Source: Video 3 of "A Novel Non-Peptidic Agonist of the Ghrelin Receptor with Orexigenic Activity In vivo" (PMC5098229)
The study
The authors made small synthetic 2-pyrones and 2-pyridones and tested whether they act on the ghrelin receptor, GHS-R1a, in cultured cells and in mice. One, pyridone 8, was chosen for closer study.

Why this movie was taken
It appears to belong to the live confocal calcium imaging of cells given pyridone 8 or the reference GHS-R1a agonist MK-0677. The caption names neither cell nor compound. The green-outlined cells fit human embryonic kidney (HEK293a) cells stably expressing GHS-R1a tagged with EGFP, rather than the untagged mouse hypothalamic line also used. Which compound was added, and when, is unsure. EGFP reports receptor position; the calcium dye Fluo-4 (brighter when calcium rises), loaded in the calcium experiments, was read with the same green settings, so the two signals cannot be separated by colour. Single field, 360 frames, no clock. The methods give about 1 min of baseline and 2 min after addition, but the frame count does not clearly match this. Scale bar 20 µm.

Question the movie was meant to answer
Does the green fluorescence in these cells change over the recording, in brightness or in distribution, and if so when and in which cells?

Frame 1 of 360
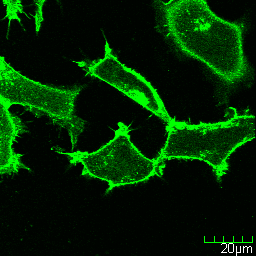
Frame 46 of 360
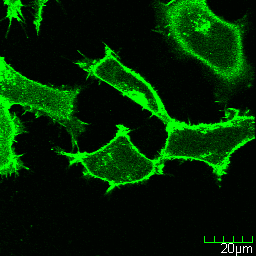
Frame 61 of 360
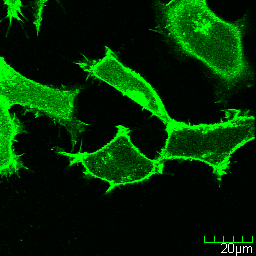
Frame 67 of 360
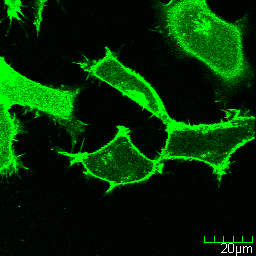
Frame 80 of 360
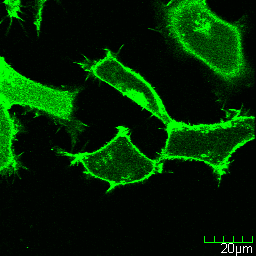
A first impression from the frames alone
If the frames are evenly spaced over the stated protocol, the shared rise falls before compound addition. Inference: about 1 min of baseline in a 3 min recording would put addition near frame 120 of 360. Seen: the shared rise is near frame 60 and the lone rise near 25, while around frame 120 cells are only dimming and no new rise begins. Either the frame spacing differs from this assumption, or the largest event is spontaneous or handling-induced. The background warns that the frame count does not clearly match the protocol, so this is a test of the reading and not a conclusion. It undercuts treating frame 60 as the compound response.

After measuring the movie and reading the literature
Movie is probably three joined clips
The idea that cells lit up before the drug was added rests on an even clock that the paper's Methods contradict; the movie has abrupt jumps at exactly frames 121 and 241, so it is probably three joined 120-frame clips, and nothing in it shows when the drug arrived.

Nothing in this file shows when the drug was added, and that test cannot be run: there is no clock, mark or vehicle movie. What can be tested is the reasoning that put addition near frame 120.

The brightening is real. Five of six measured cells rise together, starting at frames 33-40 and peaking at 48-71. The change fills cell interiors without shifting edges, as calcium dye would. The sixth cell, at the image edge, rises earlier on an unstable baseline. Rises are mostly modest: one cell reaches 1.74 times baseline, one 1.36, and the rest 1.18 or less. The first reader's frame 60 is a second, steeper phase in three of the five.

The timing argument fails because it spreads three minutes evenly over 360 frames. The Methods describe baseline images every 10 s for one minute, then images every 1 s for two minutes. One third of the frames is therefore not one third of the time.

The pixels suggest where 360 comes from. The two largest one-frame structural jumps lie exactly at 120/121 and 240/241. Skipping 9-12 frames elsewhere reproduces them; skipping one does not. Focus may contribute, and lesser steps occur at 11 and 83-87, but two jumps at exact multiples of 120 make three joined runs likely, about 90%. Frame-to-frame change is uniform, so no tenfold slower baseline is visible. That each run lasted two minutes is inference.

Video 2, with similar receptor-EGFP cells, offers limited support. It has 132 frames and a jump at 13; twelve of twelve regions rise at frames 20-22, inside its apparent 120-frame run. But its first twelve frames include focus shifts, and I chose the 12 + 120 division after seeing it. Videos 1 and 4 show no such joins.

I put drug presence before the shared rise at about 60%. For: Video 2, and no shared large response in block 2 in six of six cells. Against: the mean peak here, 1.27, is below the published bars of about 1.55-1.67, although those are area-based; and onset comes about 35 frames into the run, against 7-9 in Video 2. That block 1 was a fast baseline, with addition in the 120/121 gap, stays possible at about 20%. Handling effects are untested.

The nearest papers opened, the source and its quinolone successor, gave no movie timing or addition mark in the passages read. What is new is small: a caution that this one file appears assembled, unmarked. Original acquisition times would settle it.

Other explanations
1) Block 1 is an undescribed fast baseline and compound entered at the 120/121 gap (about 0.2). For: a gap there; small intensity steps and a slow block-2 creep in some cells. Against: 10-s baseline in Methods; no shared large block-2 response in 6 of 6 cells. 2) Addition during block 1, for example near the frame-11 focus-like step, onset about 23 frames later: a sub-case of the favoured view (about 0.25 of the whole). Against: similar steps occur elsewhere (83-87). 3) The shared rise is spontaneous or caused by handling or flow, whenever the drug came (about 0.2). Untested: no vehicle movie. Overlaps 1 and 2. 4) The jumps are refocusing in a continuous run (about 0.1). For: edge pattern is partly inward, focus-like; Videos 1, 2 and 4 contain focus jumps at other frames. Against: exact multiples of 120, twice. 5) The rise itself is focus or display artefact: rejected by interior filling and low drift, although 3-17% of mask pixels are saturated, which would blunt peaks.

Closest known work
Nearest: PMC5098229 (source, opened in passages) gives the uneven sampling; left as new is only that this file appears joined at 121 and 241. PMC6032407 (opened in passages): same laboratory protocol by citation, same cells and microscope, agonist responses as normalised means; passages read gave no movie timing. PMC3002894 (opened in passages): HEK293 calcium transient peaking 32 +/- 2 s after an extract, with a no-response control extract; differs in stimulus and having a known application time. PMC8883476 seen in search only.

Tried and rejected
Slow 10-s section in the main movie: not found. Duplicates and drift: none of note. Synthetic skips as positive control: passed. 120-frame joins in Videos 1 and 4: at 61, 121, 141, 241 all z <= 1.5; their large jumps lie elsewhere (181 and 145; 129-130). Match of response size to Fig. 5A: came out weaker than I first claimed. My first draft counted ROIs as cells; corrected to 5 of 6 cells. ROIs that missed a cell ('spindle_bright', first 'elong') were dropped.

